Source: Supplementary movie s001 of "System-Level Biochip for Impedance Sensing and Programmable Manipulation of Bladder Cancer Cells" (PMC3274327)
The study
The authors build a chip that uses dielectrophoresis (DEP), the force on a cell in a non-uniform AC electric field, to handle human bladder cancer cells and measure their impedance. It has a transparent ITO top electrode, a flow chamber, a gold middle electrode on an SU-8 layer, a 3 × 3 array of micro-cavities in that layer, and a separate bottom electrode under each cavity.

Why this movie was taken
To document cell handling on the chip. Unlabelled cells in sucrose solution are filmed through an optical microscope; there is no fluorescent marker. The line is T24 (about 15 µm) or TSGH8301 (about 20 µm); the movie's caption does not say which. Cavities are 20 µm wide, 20 µm apart and 10 µm deep. AC signals can be switched between the top electrode and the middle or individual bottom electrodes. Title cards and a lab logo are overlaid; one card reads "Trapping Cells to 3 x 3 Array". No clock or scale bar is visible in the two frames checked; playback speed is not stated.

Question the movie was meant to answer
How do the cells move, if at all, relative to the micro-cavity array while AC signals are applied?

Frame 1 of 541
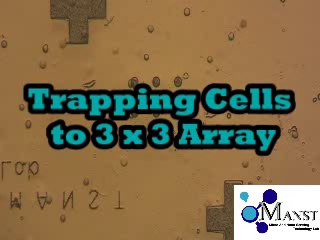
The system is a suspension of human bladder cancer cells, epithelial cells that have lost their attachments and rounded up, lying over a chip with nine cell-sized wells. An intact cell has a thin insulating membrane around an ion-rich, conductive cytoplasm. In a non-uniform AC field, charge builds up at these boundaries and makes the cell a dipole. In poorly conducting sucrose, which also supports the cell osmotically, viable cells are generally drawn toward strong field at suitable mid-range frequencies (positive DEP) and pushed away at lower ones, where the membrane screens the interior. In a similar SU-8 microwell chip, positive DEP in sucrose buffer at 6 MHz trapped suspended prostate cancer cells (PMC7019789). The experiment asks whether switching the field between electrodes can steer cells into the cavities; any such movement would be passive, far faster than crawling.

At this moment the free cells look dispersed and mostly single. Some are sharp and others blurred, so they probably sit at different heights. The top three cavities are visible, and a rounded body, probably a cell, overlaps the rim of the left one. A second outline seems to overhang the middle-left cavity between the lines of the title. The title hides most of the other sites, so whether cells already crowd the array cannot be judged, and rims and electrodes give contrast much like a cell's. One frame cannot show whether the field is on.

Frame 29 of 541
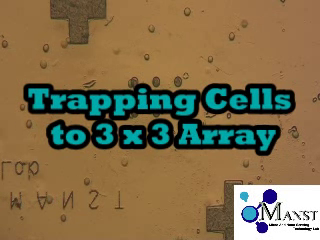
The suspended cells are being carried by the liquid and are not steered toward the cavities. The free cells I can follow shift together one way, return past their starting positions between frames 15 and 20, then drift back, ending almost where they began, while the chip features stay fixed. These cells are unattached and cannot swim, so the likely driver is the medium sloshing as pressure in the flow chamber settles.

The cells do not all travel equally far. A blurred cell near the upper alignment mark swings roughly three times as far as a sharply focused neighbour. Flow is slowest at the chamber walls, so the sharp cells probably lie near the floor and the blurred ones higher in faster liquid, which supports the earlier reading of different heights. DEP would instead pull cells toward or away from field maxima, and no convergence on the array is visible.

The rounded body at the left cavity's rim stays put, so if it is a cell, it is stuck or held there. The briefly ragged cell outlines are compression, not blebbing.

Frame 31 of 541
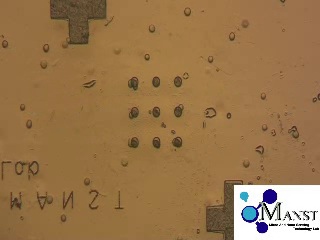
Cells probably already occupy much of the array, held there while the rest of the suspension stays free. With the title gone, all nine cavities are visible, and rounded outlines overlap at least five of them, including the whole left column. The outlines sit on different sides from one cavity to the next, which fits individual cells better than a repeated feature of the chip.

So many overlaps would be unlikely if the sparse free cells had settled at random. Positive DEP before or during filming could have concentrated them, since field is strongest near the cavity edges, but adhesion or leftovers from an earlier loading are also possible. No cell is seen arriving in this interval. The free cells barely drift, so the sloshing has nearly stopped, and nothing yet shows whether the field is on.

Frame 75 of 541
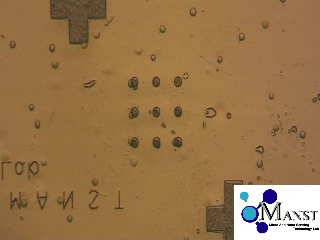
The cell at the rim of the middle row's right-hand cavity is drawn into that cavity, the first capture seen here. It lies over the rim until about frame 50, creeping inward slightly, is mostly inside by 54–56 and seated by 58–60, moving roughly 8 µm.

Until then the rim cell is only loosely placed: the free cells rock to and fro by 2–4 µm (up to about 10 µm for a blurred one) with no net drift, and around frames 36 and 43 it rocks with them, while the cell overhanging the middle-left cavity does not. Its final move runs partly across the flow axis and is not undone by the next swing, so bulk flow alone is an unlikely driver. A local pull toward the cavity fits positive DEP: the cell's polarised cytoplasm is drawn to the strong field near the cavity edge and bottom electrode. Slipping in under gravity, helped by the rocking, remains possible. DEP force falls off steeply with distance, which would explain why more distant cells do not converge.

After frame 60 the flow resumes and sweeps the free cells one way, the blurred ones up to two to three times farther than most sharp ones. The captured cell stays put, sheltered by the walls and perhaps held by the field.

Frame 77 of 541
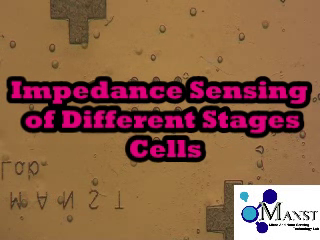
The cells do not visibly move in this interval: free cells, sharp and blurred alike, keep their positions. Either the flow has paused or the picture is held still under the new title, so two frames cannot show that the medium has settled.

The title announces a shift from capturing cells to measuring them, but it hides most of the array and no electrical reading is shown. A cell seated between electrodes impedes current because its membrane acts as a thin capacitor around conductive cytoplasm. Cell size, membrane folding and internal ion content all affect the impedance, so cancer lines of different stage could differ. In other work, T24 is classed as high grade and TSGH8301 as low grade (PMC9103877), but nothing here identifies the line.

Just before the title, outlines still overlapped the rims of the left-column cavities, with apparently more than one at the top. Such partial or multiple occupancy would probably blur a single-cell reading.

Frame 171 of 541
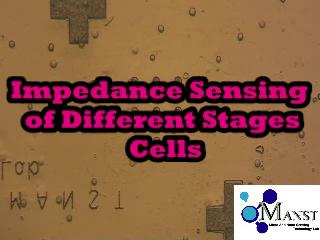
The free cells creep back against the earlier sweep while the visible rims of the array stay fixed, so a slow residual flow carries them in the reverse direction. This settles the doubt in my last note: the picture is live, and two adjacent frames were simply too close together to show the drift. The cells hardly move at first, then drift steadily from about frame 124. A slow return after a sudden displacement suggests pressure or compliance in the chamber relaxing.

Blurred cells travel up to about half a cell diameter, and most sharp ones only a fifth or less. The same flow gradient thus persists, with slower liquid near the wall. Cells on both sides of the array move the same way, so DEP is not visibly gathering them, although a weak or short-range field could still be on.

A sensing field need not move cells: impedance is usually probed with a small signal. Wells might shelter cells from this drift, but the title hides their contents and no electrical reading appears. Against the 40 µm cavity spacing, the free cells look roughly 10–13 µm wide, tentatively closer to T24 than TSGH8301. On that scale, however, the nominally 20 µm cavities measure only about 15 µm, so cell sizes and distances could be underestimated by about a quarter.

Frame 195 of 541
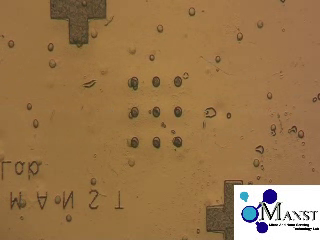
The cells at the array are truly held, because a sudden flow pulse moves every free cell but not them. Around frames 187–189 the loose suspension is jerked along the drift, sharp cells by about 4–7 µm and the most blurred by nearly 20 µm, and by frame 193 it has sprung back almost completely. Such an elastic rebound probably reflects a pressure knock on the chamber. The cell overhanging the middle-left cavity shifts by half a micrometre or less and recovers, and the outlines at the top-left stay fixed. Walls cannot explain this for cells that lie partly outside their wells, so positive DEP at the cavity edge or adhesion to the surface must be holding them. The cell captured earlier in the middle row's right-hand cavity is also still seated.

One array cell has changed: the cell overhanging the bottom-left cavity now has a soft, faint outline, whereas it was sharp before the title. It has perhaps risen out of focus, though a fading or swelling cell would also look softer. It too resists the pulse.

Over the whole interval the slow drift continues, blurred cells moving up to about 5 µm and most sharp ones 1–2 µm. None joins the array or leaves it. Extra cells at a rim would add parallel current paths and complicate single-cell impedance, but no reading is shown.

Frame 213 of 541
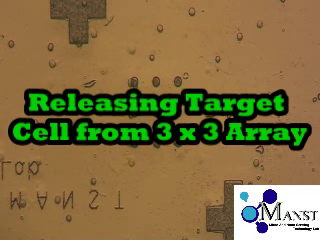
The array cells remain held, and the loose suspension has almost stopped moving. Before the new title appears, the cell in the middle row's right-hand cavity is still seated and the left-column cells still overhang their rims. The top row looks unchanged afterward. Free cells shift by about 1 µm at most, so with so little drag this stillness does not show whether DEP, adhesion or the cavity walls hold the captured cells.

The title announces release of a target cell, but none is visible yet. Release could come from removing the attracting field so that flow carries the cell away, from changing frequency so the cell is repelled (negative DEP), or from drawing it toward another electrode, such as the top one. It would also test what holds the cells: if one leaves when its own electrode is switched while its neighbours stay, local electrical control would be favoured over shared flow. Firm adhesion would resist release.

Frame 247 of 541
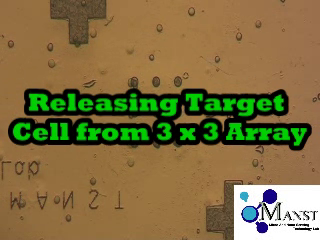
No release is visible yet: the cells at the top-row cavities stay in place, including the one overhanging the left cavity, while slow flow carries the loose suspension past them. The near-stop at frame 213 was therefore only a lull. Free cells on both sides of the array creep the same way, blurred ones about 2–3 µm and sharp ones about 1 µm or less, so shared drag still explains their motion better than DEP. The title hides the other two rows almost entirely, so a cell there could have shifted unseen.

This weak drift also bears on how release could work. Switching off an attracting field would probably not free a seated cell by itself: cells are usually slightly denser than isotonic sucrose, so a cell would tend to stay in a 10 µm deep well. Stronger flow, or a field that actively lifts or repels the cell, would probably be needed. The overhanging cell's stillness remains compatible with either DEP or adhesion.

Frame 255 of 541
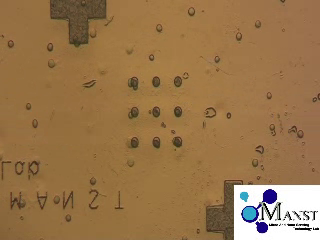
No cell has been released yet: the array cells still hold their places as the title clears and all nine cavities come back into view. The cell captured earlier in the middle row's right-hand cavity is still seated, and cells still overhang the left-column rims, with more than one apparently at the top-left cavity. This removes my last note's worry that a cell in the hidden rows might already have left.

The cell overhanging the bottom-left cavity keeps its place but looks softer still, with its side outline almost gone, so it may be rising at the rim while remaining held sideways. Its neighbours along the column stay sharp, which makes a general change of focus unlikely.

The loose cells continue their slow shared drift, with blurred ones moving roughly 1 µm and sharp ones barely at all. Any strong release field is therefore probably not yet on, or is too weak to overcome what holds the cells, whether positive DEP or adhesion. The cells' oval outlines should not be read as stretching by the field, because the picture elongates the array spacing along the same axis. With every site visible, a departure from one cavity while its neighbours stay would now be easy to recognise.

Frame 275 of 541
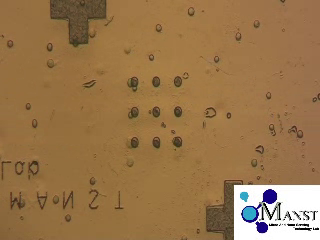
Two cells at the top-left cavity begin to move outward together, the first sign of release. Both hold still through frame 271. Between 272 and 275 the small cell at the lower rim slips about 2 µm away from the centre, so more of its outline stands clear, and the larger cell overhanging the left side shifts outward by about 1 µm.

The small cell moves mostly across the shared drift, with a lesser step along it; the larger one moves along it. Free cells hardly move in those four frames, so the sudden start makes flow alone an unlikely driver. Each cell leaves on the side it was already on, as expected of negative DEP pushing polarised cells away from strong field at the cavity edge. Attraction toward another electrode would also fit. Loss of an attracting field would free the cells but would not push them.

The seated cells and the cell overhanging the middle-left cavity stay put, which favours a field switched at one cavity and argues against firm adhesion of the moving cells. This is only one short step, however, and neither cell has left. Over the whole interval the drift carries blurred cells about 2–4 µm and sharp ones 1–2 µm or less.

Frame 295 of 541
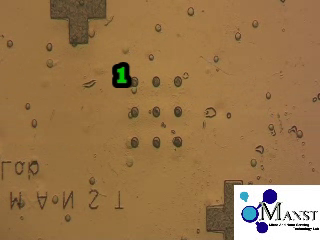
The small cell at the top-left cavity keeps edging outward but does not come free. It moves about 2–3 µm farther from the centre, mostly early in the interval, then nearly stalls with its upper edge still at the lower rim. A short push that fades fits negative DEP, because the force on the polarised cell weakens steeply as it leaves the strong field at the cavity edge. A brief field pulse, or residual contact with the rim or a neighbouring cell, could also explain the stall.

Flow still does not explain the move: loose cells drift sideways, blurred ones about 2–4 µm and sharp ones under 1 µm, while this cell moves across that direction. Cells at the other eight cavities hold their places, which strengthens the case for a field switched at one site.

The "1" marks this cavity, probably as the release target, but hides the cell overhanging its left side, so whether that cell is also being pushed is unknown.

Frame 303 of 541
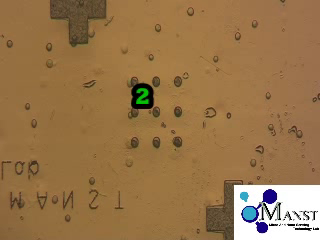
The release at the top-left cavity has paused: neither of its two peripheral cells comes free. The small cell stays just outside the lower rim through frame 301, with no clear further movement, before the "2" covers it. This prolongs the stall and fits a repulsive DEP push that has faded with distance or been switched off, though contact with the rim or its neighbour could also hold the cell.

With the "1" gone, the second cell still overhangs the left side, so it has not been expelled. It looks softer than it did at the first step, and softer than the sharp cell at the middle-left cavity, perhaps because it has risen, where the field and its hold on the rim would differ.

The "2" sits just above the middle-left cavity, so it probably names that site as the next target, in keeping with "1" beside the top-left one. The cell overhanging that cavity has not yet moved.

One blurred free cell drifts about 2 µm while sharp ones barely move, and the visible cells at other cavities stay put.

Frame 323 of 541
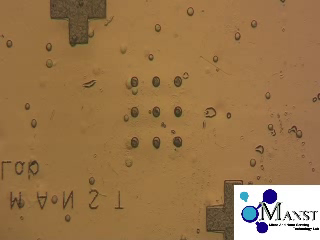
The cell overhanging the middle-left cavity is expelled and now stands clear of the rim, the most complete release so far. It stays put through frame 306, moves outward about 7 µm by 313, then slows to a creep, travelling roughly 9 µm in all. It leaves on the side it was overhanging, away from the cavity centre. A burst that fades with distance fits negative DEP, probably from that cavity's electrode switched to a repelling frequency, although attraction to another electrode remains possible. In another chip with individually addressed electrodes, negative DEP released a single trapped lymphocyte (PMC7143322).

Drag alone is unlikely: other sharp cells move about 1 µm or less and blurred ones about 3 µm, and a far stronger flow pulse earlier failed to dislodge this cell. The late creep, though, could be the shared drift carrying the now detached cell. Firm adhesion is ruled out for this cell.

Most other sites hold still, favouring local control, but not all. The soft-edged cell at the top-left shifts 2–3 µm diagonally outward, mostly late in the interval, while its small neighbour stays just outside the rim. The cell in the bottom-middle cavity also begins to shift slightly, its bulge moving from the lower right toward the bottom of the rim.

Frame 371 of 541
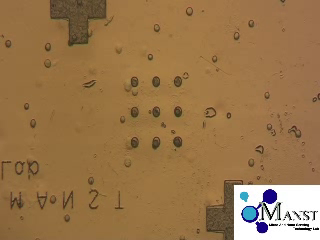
The cell expelled from the middle-left cavity moves farther away, the two cells at the top-left cavity creep outward, and the cell in the bottom-middle cavity works its way round its rim. The released cell travels about 7 µm, most of it before about frame 347, leaving it well clear of the rim.

Shared drift explains only part of this. Most sharp free cells move 1–3 µm the same way, and the blurred cell above the array about 8 µm, but the released cell also shifts slightly across the flow, along its original line of escape. A weakening negative DEP push probably still acts on it. Such a push could also have lifted it into faster liquid, although its focus does not show this clearly.

At the top-left, the soft-edged cell moves about 4 µm diagonally and the small one creeps outward, ending the stall, so neither is firmly adhered.

The bottom-middle cell bulges past the bottom of its rim by about frame 345, and by 371 the bulge has slid 3–4 µm along the drift to the lower left. It is loosening although no number marks it yet. That weakens a strict one-site account: the repelling field may spread to neighbours, or its holding field may already be off. The other seated cells stay put.

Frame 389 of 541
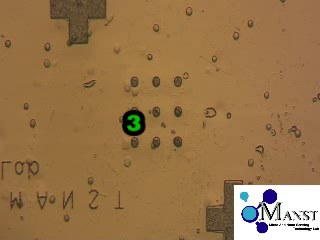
The soft-edged cell at the bottom-left cavity moves off, probably the third targeted release, since the "3" sits just above that site. It keeps its place until about frame 378, then slides outward about 6 µm, leaving a gap at the rim. It had stayed at the rim while blurred free cells drifted past, and it now outpaces even the blurred cell above the array (about 3 µm; sharp ones about 1 µm). Release from a hold, probably with a negative DEP push, therefore fits better than drag alone, although it moves mainly along the flow. Its blur suggests that it lies above the floor, where drag would help once it was loose.

The cell in the bottom-middle cavity, already loosening, jumps outward at almost the same moment. Around frame 380 it slips a few micrometres so that it bulges clearly over the lower-left rim, then holds roughly that position. Two neighbouring cells moving together suggests either that the repelling field reaches both or that both electrodes were switched; a flow pulse is unlikely because free cells show none.

Visible cells in the right-hand cavities stay seated. At the top-left, the soft-edged cell creeps perhaps 2 µm while its small neighbour barely moves. The "3" hides most of the previously released cell.

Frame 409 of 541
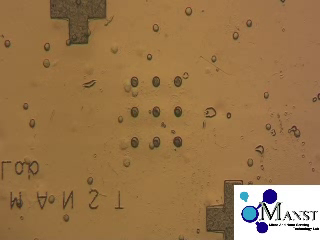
The cell at the bottom-middle cavity keeps leaving its well, probably the release that "4" announces, because that number sits just above it. It slips about 3 µm farther over the lower-left rim, but still touches or slightly overlaps it. The soft-edged cell from the bottom-left cavity, now well clear of its rim, moves on about 4 µm.

This step is less diagnostic of DEP than earlier bursts. Both cells move mainly along the flow, faster than sharp free cells (about 1 µm) but no faster than the blurred one above the array (about 5 µm). Weak negative DEP could still be pushing them, or could have lifted them into faster liquid, as their soft edges hint. The bottom-middle cell's outline softens as it comes over the rim, which fits some lifting out of the well.

The cell released from the middle-left cavity now drifts only about 2 µm, much closer to its free neighbours, so it is probably beyond the field's reach. Its former cavity still looks dark inside, so darkness alone does not prove occupancy.

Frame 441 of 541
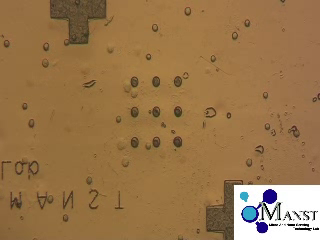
The cell at the bottom-middle cavity comes fully free, completing the release that "4" probably announced. It travels about 6 µm at a fairly steady pace, and a clear gap now separates it from the rim. Earlier it moved partly across the flow, but now it goes almost straight along it. Drag therefore probably carries it, helped by weak negative DEP or by having been lifted into faster liquid: sharp free cells mostly move only 1–2 µm, while the blurred one above the array moves about 8 µm.

The cells released earlier from the left column's middle and bottom sites also drift on, by about 4–5 µm, and neither returns, so no strong recapturing field reaches them. The top-left pair moves 2 µm or less, though the small cell looks softer and may have risen slightly. The seated cell in the middle row's right-hand cavity holds its place. The vacated cavity keeps an inner outline, which could be its own structure or another cell.

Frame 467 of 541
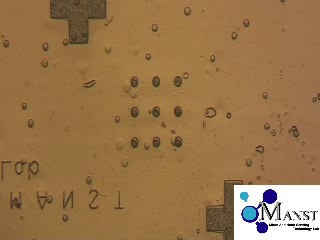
The cell at the bottom-right cavity begins to leave its well, probably the fifth targeted release. It stays seated through about frame 446, starts to bulge over the left rim by 450 and creeps out to frame 467, about 5 µm in all, still overlapping the cavity. The "5" appears just above it a few frames before it moves, supporting my reading that each number marks the target site.

The cell moves mainly along the flow, so direction alone does not separate drag from DEP. But steady drift had left it seated until now, and its sudden start suggests that negative DEP lifted it to the rim, where drag could help. Sharp free cells move about 1 µm, the blurred one above the array about 4 µm.

The cell freed from the bottom-middle site drifts about 3 µm farther, the small top-left cell about 2 µm, and its soft neighbour and the seated middle-right cell barely move, favouring local control. As the cell shifts aside, its cavity shows an inner outline like its neighbours', so that feature is more likely chip structure than a second cell.

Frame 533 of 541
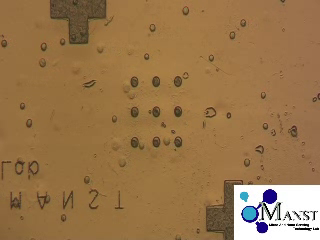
The cell at the bottom-right cavity comes fully free, completing the fifth release. It travels about 14 µm along the flow, clearing the rim by frame 500 and then slowing. Sharp free cells move only 3–4 µm and the blurred cell above the array about 15 µm. The released cell also looks softer, so negative DEP probably pushed it out and lifted it into faster liquid, with drag taking over as the push faded.

The cell from the bottom-middle site drifts about 9 µm, up against the bottom-left cavity, but is not drawn in. No strong attracting field therefore seems active there. The released middle-left cell moves on about 6 µm. The top-left pair moves only 2–3 µm despite looking soft, so blur alone does not predict speed; residual contact or a local field may restrain them.

The vacated cavity still looks dark with an inner outline. My reports that the middle-right cell is "still seated" therefore rest mainly on seeing it enter and never seeing it leave.

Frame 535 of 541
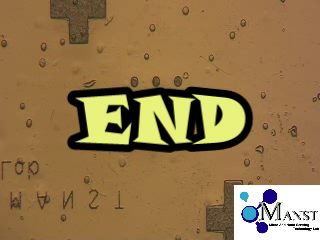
The cells do not visibly move in this last short interval. Free cells, whether sharp or blurred, keep their positions, which is expected from two adjacent frames in such slow flow. The closing title hides the lower two rows and the recently released cells, so nothing new can be said about them.

Taken together, the movie shows one rim cell entering a cavity, array cells resisting a flow pulse that jerked every tracked free cell, and then cells at five sites leaving in turn. That sequence fits passive cells steered by switched DEP, with drag carrying them once clear. Their displacement also argues against firm adhesion. The sites differ in strength of evidence: the middle-left burst is hard to explain by flow, whereas the bottom-row departures ran largely along it. Control was not perfectly local, because the bottom-middle cell loosened early and jumped together with its bottom-left neighbour. Field settings and impedance readings are never shown, so DEP remains an inference, and so does the cell line.

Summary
Rounded, unattached bladder cancer cells move only when something pushes them. Liquid drag moves them all together; an AC field can move them singly, because their insulating membrane and conductive cytoplasm make them polarisable. The loose cells slosh in frames 1–29. By frame 31, with the title gone, cells overlap at least five cavities, and one rim cell enters the middle row's right-hand cavity in frames 50–60. Flow then sweeps the free cells one way (60–75) and afterwards creeps back; by frame 533 many are near their starting positions. A sharp flow pulse in frames 187–193 jerks the tracked free cells and lets them spring back, yet array cells lying partly outside their wells stay, so something holds them.

Cells then leave in turn: the top-left pair edges outward (from 272), the middle-left cell is expelled (307–323), the soft cell at the bottom-left moves off (from about 378), the bottom-middle cell loosens early (303–371) and comes free (380–441), and the bottom-right cell follows (450–500). The numbers 1–5 sit beside or above these sites in the same order. This fits negative DEP followed by drag. The impedance section shows no reading.

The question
The movie answers this partly. Cells do move relative to the array: one enters a cavity (50–60), and cells at five sites move out (272–500). The middle-left burst and the top-left step (272–275) are hard to explain by flow, especially as the earlier pulse failed to dislodge those cells. The bottom-row departures run largely along the drift, so drag contributes there. Control looks mostly local, but the bottom-middle cell loosened before its number and jumped with its bottom-left neighbour at about 378–380, so fields may overlap.

Loading of the full array is not shown: most outlines at the array were there when the title cleared at frame 31, and vacated cavities look much like occupied ones, so occupancy is uncertain. No frame shows voltage, frequency or switching, so DEP is a likely cause, not a demonstrated one. Selective release by negative DEP at addressed electrodes is known from another chip (PMC7143322). Distances assume a 40 µm cavity spacing and could be about a quarter too small, because the nominal 20 µm cavities measure only about 15 µm on that scale.

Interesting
1. Released cells outrun sharp free cells and several soften, notably the bottom-right cell (467–533). The bottom-left cell softened between frames 75 and 255, long before it left, while its neighbours stayed sharp. Repulsion may lift cells into faster liquid, or the hold on that cell may have weakened early. I am moderately sure that cells rise, but the soft top-left pair stays slow, so contact with the rim may matter. Focus stacks with tracer beads, field on and off, would test this.

2. One free cell beyond the right-hand column, level with the gap below the array, sharpens between frames 1 and 171, and its speed falls from about 1.4 times a sharp cell's in the early sweep to about 1.2 times after frame 441. It may be sinking, as cells denser than the sucrose would. Another free cell sharpens but stays fast, so my confidence is low; depth tracking without a field, at several sucrose densities, would test it.

3. Cell bodies differ in size, and the small top-left one moves early but stalls. It could be a smaller cell or a shrunken, dying one, with different polarisation and drag; prolonged sucrose exposure does lower viability in other work (PMC8645848). This is a guess. Viability and DNA stains, combined with DEP frequency sweeps on single cells, would separate size from membrane damage.

